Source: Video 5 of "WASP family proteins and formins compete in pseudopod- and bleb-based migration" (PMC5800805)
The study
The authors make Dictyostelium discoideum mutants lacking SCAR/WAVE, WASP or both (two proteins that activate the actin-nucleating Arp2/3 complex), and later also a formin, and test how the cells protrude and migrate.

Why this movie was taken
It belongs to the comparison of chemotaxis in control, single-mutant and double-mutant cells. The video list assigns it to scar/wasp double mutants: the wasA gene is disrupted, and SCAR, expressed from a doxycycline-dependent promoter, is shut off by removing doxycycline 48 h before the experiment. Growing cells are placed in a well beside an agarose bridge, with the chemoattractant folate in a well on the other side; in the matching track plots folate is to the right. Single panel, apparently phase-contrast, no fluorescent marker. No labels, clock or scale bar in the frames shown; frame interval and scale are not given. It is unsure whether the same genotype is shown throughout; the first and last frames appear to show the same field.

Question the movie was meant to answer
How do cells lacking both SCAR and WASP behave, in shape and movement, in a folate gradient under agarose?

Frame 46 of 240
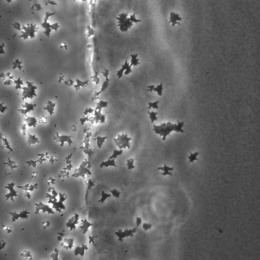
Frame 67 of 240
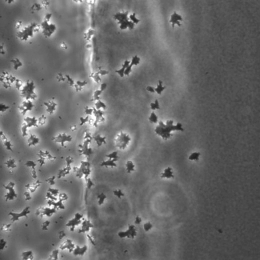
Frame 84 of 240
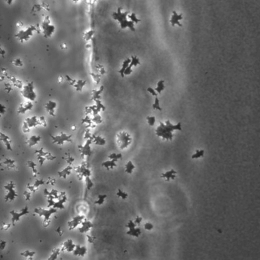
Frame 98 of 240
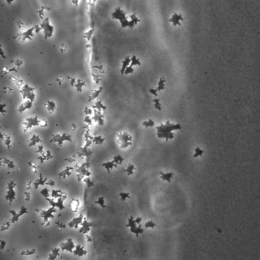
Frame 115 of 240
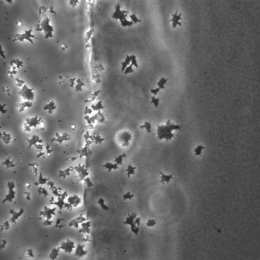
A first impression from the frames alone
A second persistent creeper moves almost straight toward folate, which the summary missed. Seen: after the split, the small folate-side piece shifts a little further toward folate in nearly every sheet from 46 to about 175. By eye it gains roughly two to three of its own body lengths with little sideways movement, while the agarose slips slightly the other way. Its gain is similar to the foremost cell's, and its path is straighter than that of the small cell singled out in the summary, so the claim that sustained travel occurred in only one cell looks wrong. It keeps a small, pointed outline with no broad front. Inference: slow, spike-based or otherwise Arp2/3-poor crawling can be persistent in some cells. Its direction could be gradient sensing, or simply persistence along the axis set by the split.

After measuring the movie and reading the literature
One "immobile" mutant cell creeps straight toward folate
One of nine cleanly tracked amoebae lacking both SCAR and WASP creeps two to three body lengths almost straight toward folate in half an hour, no faster than its sister cell, and the source paper already plots slow, weakly folate-biased movement for these "essentially immobile" cells.

What cannot be tested comes first: there is no folate-free movie of this mutant and no actin marker here, so neither gradient sensing nor spike-driven crawling can be shown. Only one separating pair was measured.

The cells lack both proteins that normally switch on Arp2/3, and the paper calls them essentially immobile. The first reader noticed that the folate-side piece of a two-lobed body near the well edge kept creeping toward folate. That is real. It can be followed in every frame from 46 to 178 without jumps and moves about 19 px toward folate and 4 px sideways at any threshold, two to three of its own lengths in 33 minutes. Debris and gel texture move 3 px the other way. The outline stays small and spiky, with no broad front.

Two details need correcting. In the same frames the foremost cell gains only 7 px; it needs the full hour to gain 16.5. And the travel fades: the cell slows and stalls in x soon after frame 178.

How special is it? Of nine cleanly tracked cells or clumps, six moved at least one body diameter, three gained one toward folate, and only this one gained two or had a forward index of 0.5 or more. Its speed equals its sister's, and another cell is as straight, sideways. So it stands out mainly by where it points. One of four random headings would come this close to folate about a quarter of the time. Across the nine, a folate bias is not significant as filmed (p 0.15) and weak after gel correction (p 0.028, or 0.064 without this cell). I could not establish which frame is right.

The idea that the separation set the heading fits one piece of two: the sister soon turned across the axis. A division is itself uncertain, because the body was two-lobed in frame 1. Leftover SCAR or unseen small blebs remain possible but nothing points to them.

The paper's wording hides this movement, but its plots do not. Double-mutant tracks in Fig. 4A are short yet lean toward folate, mean speed is 1.21 um/min, and Fig. 7C shows a positive forward index. Fig. S3D, by contrast, shows the fast folate-induced actin rise is lost. Directed crawling without Arp2/3 is known in fibroblasts and confined neutrophils.

So the reader is right that more than one cell travels and that 'lack of movement' is too strong. The best account is the straight end of a weak residual crawling that the paper already plotted.

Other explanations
1. Heading set by chance or kept from the separation axis (about 40% as cause of direction; overlaps the best explanation). For: the D2-to-D1 line at frame 46 is about 15 degrees off folate and D1's net path 12 degrees off on the other side. If headings were random, at least one of 4 movers falls within 12 degrees of folate with probability 0.24, one of 12 with 0.56. Against axis memory: of the two pieces only one kept the axis; D2 went -2.2 px in x and 16.8 px sideways. This is 1 pair; other separating pairs were not measured.
2. Residual SCAR in this cell (about 10%). For: nothing direct. Against: no broad front seen; speed equals its sister's; about 0.11 body diameters/min (calculated) against medians of 0.41 (8 wasA- tracks) and 0.55 (4 rescue tracks) in Video 4; Westerns show SCAR lost in the population. Not testable per cell.
3. Slow blebbing (about 10%). For: the double mutant can bleb when highly compressed (Fig. 6B). Against: no bleb recognised here, but 15 s frames and a 7-px cell could miss them.
4. Drift or gel slip (under 2%): it runs the opposite way.
5. Identity swap (under 2%): excluded.
6. The 'split' is two touching cells parting, not a division (about 40%, unresolved): already two-lobed at frame 1, no mitotic rounding, near-constant total dark area.

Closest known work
Nearest: PMC5800805 (source, opened): same cells and assay; its speed, track and FMI plots already contain slow folate-biased movement. What is left as new is only the description of one straight mover after parting from a neighbour or sister.
PMC7882613 (opened, passages): Arp3-depleted mouse fibroblasts with many filopodia keep near-normal speed and a moderately reduced FMI, but lose directional persistence. Same: directed crawling without Arp2/3. Differs: cell type; persistence falls on average, while D1 is one straight mover.
PMC6805013 (opened, passages): confined WAVE-null and ARP2-null neutrophils keep persistent motility. Differs: much faster, serpentine protrusions.
PMC2645504 (opened, passages): review and model including myosin-II-null Dictyostelium daughters crawling in opposite directions. Differs: D2 left the axis.
PMC7877599 (opened, passages): directional memory in Dictyostelium of about 20 s (SCAR-based) and about 2 min (cGMP/myosin); neither obviously covers 33 min without SCAR.

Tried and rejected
Background drift (opposite sign); identity swap; threshold dependence; spliced frames (only small differences about every 30 frames, probably compression); unusual speed (equal to sister); axis memory in both pieces (D2 turned). The attempt to fix the true reference frame from well specks failed (1 speck). The 21-track direction summary in a check mixes fragments and clumps (mean cosine 0.08 raw, 0.42 corrected) and is replaced by the 9-cell test; in a check the corrected FMI also adds drift to displacement but not to path length. One of the 9 clean tracks ('bub', in a bright halo) has an area jump of 1.7 and is the weakest. No micrometre scale could be set for Video 5. Not run: folate-free control (none exists in the set) and other separating pairs.

